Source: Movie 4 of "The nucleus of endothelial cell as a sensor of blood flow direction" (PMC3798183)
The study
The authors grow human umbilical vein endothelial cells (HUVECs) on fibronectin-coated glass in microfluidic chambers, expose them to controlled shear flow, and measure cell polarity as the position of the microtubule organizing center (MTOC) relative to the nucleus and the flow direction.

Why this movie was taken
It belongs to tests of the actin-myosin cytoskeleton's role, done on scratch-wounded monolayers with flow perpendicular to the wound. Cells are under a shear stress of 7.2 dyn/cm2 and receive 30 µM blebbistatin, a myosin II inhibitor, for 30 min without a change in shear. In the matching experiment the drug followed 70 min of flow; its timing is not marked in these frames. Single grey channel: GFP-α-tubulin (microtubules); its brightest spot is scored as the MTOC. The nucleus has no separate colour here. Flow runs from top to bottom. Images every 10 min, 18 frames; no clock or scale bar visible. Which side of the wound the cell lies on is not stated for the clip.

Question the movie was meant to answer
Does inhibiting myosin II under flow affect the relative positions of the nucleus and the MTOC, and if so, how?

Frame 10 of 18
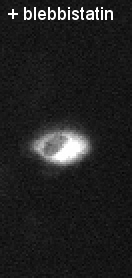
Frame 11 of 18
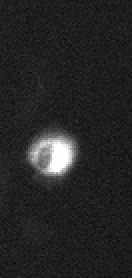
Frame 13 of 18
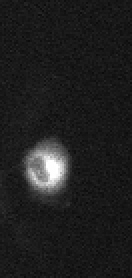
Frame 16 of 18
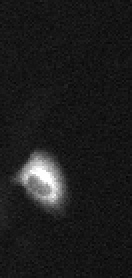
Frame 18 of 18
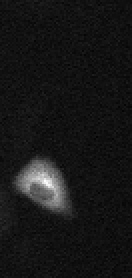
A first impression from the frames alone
Nucleus and MTOC region turn together by a similar angle: the reversal looks like rotation of a coupled unit. Seen: from frame 9 to 18 the nucleus's long axis turns by roughly 130-140° in one sense (slightly oblique, parallel to flow at frames 11-12, oblique the other way, almost crosswise again). The direction from nucleus to dense tubulin turns by a similar amount in the same sense, and the tubulin stays on the same long side of the nucleus throughout. Angles are by eye and saturation hides the MTOC in the middle frames. Established: nucleus and centrosome can be linked through LINC complexes and dynein. Inference: the simplest reading over the whole interval is a nucleus-centrosome complex turning as one body, rather than a loose nucleus sliding past its MTOC. This weakens my earlier two-step reading, which stressed separate movements. The background's assay scores only MTOC position, so it would count rotation and slippage as the same reversal.

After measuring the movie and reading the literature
Nucleus and microtubule centre turned together in one cell
In 1 of 1 endothelial cells filmed with a myosin blocker under flow, the outline of the oval nucleus and the microtubule-rich patch beside it turned by similar amounts, but the cell shape changed with them and no landmark shows whether the nucleus itself turned.

The deciding test is missing: Movie 4 has no readable nuclear landmark, centriole label or independent cell boundary, and my texture test failed. Whether the nucleus itself turned with its microtubule-organizing centre (MTOC), and why, is therefore untested. Everything here concerns one blebbistatin cell and one event.

A cell's front-back direction is often read from which side of the nucleus the MTOC lies. The paper reports that weakening actomyosin under flow reverses this, and explains it by the nucleus being pushed downstream. The first reader proposed that nucleus and MTOC turned as one unit.

The observation holds. From frame 9 to 18 the nuclear long axis turned 139 degrees and the direction to the dense tubulin 133 or 169, depending on definition, in the same sense. Tubulin stayed near the same long face, within about 15 degrees of perpendicular over 17 frames. Frames 9 and 18 are almost unsaturated.

The interpretation cannot be decided. The cell changed too: direction from nucleus to cell-mask centre turned 148 degrees, although that mask comes from the same tubulin image. The cell rounded and re-spread, so an oval nucleus lying along one edge, with tubulin on the roomier side, would give this pattern without a special link. About 50 degrees of nuclear turning preceded the drug label. At frame 10, the hardest fit, tubulin had moved about 56 degrees and the nucleus about 24; the authors' overlay in Fig. 3c shows a similar mismatch. One undrugged cell partly co-turned.

Movie 3 allows a landmark test in one latrunculin cell. I picked its three nucleoli by hand from detected peaks in 14 frames; two pre-drug frames were left out. Their triangle matched in the same order before and after in 49 of 49 frame pairs (median error 0.33 pixel, against 1.77 reversed). These pairs are one cell, not 49 repeats. From frames 8-9 to 13 the nucleoli turned only 26-35 degrees while tubulin went from 77 to -64. Tubulin direction also wandered from the nucleoli before the drug. Afterwards, however, frames 13-19, nucleoli turned 46 and tubulin 47 degrees together. So co-turning exists in that cell, but did not produce its reversal. This assumes no flip in unreadable frames 10-11.

I rank whole-cell reshaping first (50%), a coupled unit second (25%), nuclear sliding third (15%). I found no measurement of nuclear orientation in the paper; its angle beta cannot separate these modes. Flexible nucleus-centrosome coupling is known in glioma cells (PMC3972233). What remains is a question: do the two drugs reverse polarity by different movements? Labelled centrioles and tracked nucleoli in many cells would answer it.

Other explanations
1. Coupled nucleus-centrosome unit (first reader), about 25%. For: similar net turn, same face; in Movie 3 nucleoli and tubulin turned -46 and -47 deg in frames 13-19, a real nuclear turn, though the cell was also elongating. Against: relative angle falls to about 59 at frame 10 (weak frame); 1 of 1 latrunculin cell failed the landmark test across the reversal itself, with a different drug.
2. Nucleus passes the MTOC under drag (authors), outline re-oriented by cell shape, about 15%. For: tubulin and axis out of step at onset; Movie 3 reversal. Against: in Movie 4 tubulin stays on the same long face, so shape change would have to mimic smooth rotation.
3. Measurement artefact or tubulin brightness marking thick cytoplasm rather than the centrosome, about 10%. Against: frames 9 and 18 have only 6 and 4 saturated pixels and angles do not depend on drift. For: saturation in frames 10-17; no centriole label.

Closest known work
Nearest opened: PMC3798183 (source): reversal under blebbistatin and latrunculin, read as downstream nuclear displacement; orientation drawn in Fig. 3c, not measured.
PMC3972233 (opened at search passages, not in full): glioma cells on micropatterned lines; nucleus and centrosome movements strongly correlated with 'tight but flexible coupling', blebbistatin used. Different: one-dimensional translation, no flow; its U87 movie notes the nucleus does not rotate.
PMC6357990 (opened, word search only): review of LINC complexes and nuclear positioning; no match for rotation or shear.
Levy and Holzbaur 2008 and Morgan et al. 2011 are cited by the source; not opened.
Left as new: the measured nuclear-axis turn beside the MTOC turn in this one cell, and the nucleolar comparison in one latrunculin cell. The literature search was limited.

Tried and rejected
Threshold segmentation failed in 13 of 18 frames. First ellipse fits locked onto wrong edges in several frames; replaced with tighter, hand-placed seeds, frame 10 refitted. Nuclear texture test in Movie 4: 'same' beat '180-degree flipped' in 12/17 pairs at lag 1, 7/16 at lag 2, 9/15 at lag 3; uninformative. Movie 2 cell A dropped because fits missed the nucleus. Step correlations of a check dropped (bad frame-10 centre). Searches for nuclear rotation under flow gave no direct match.

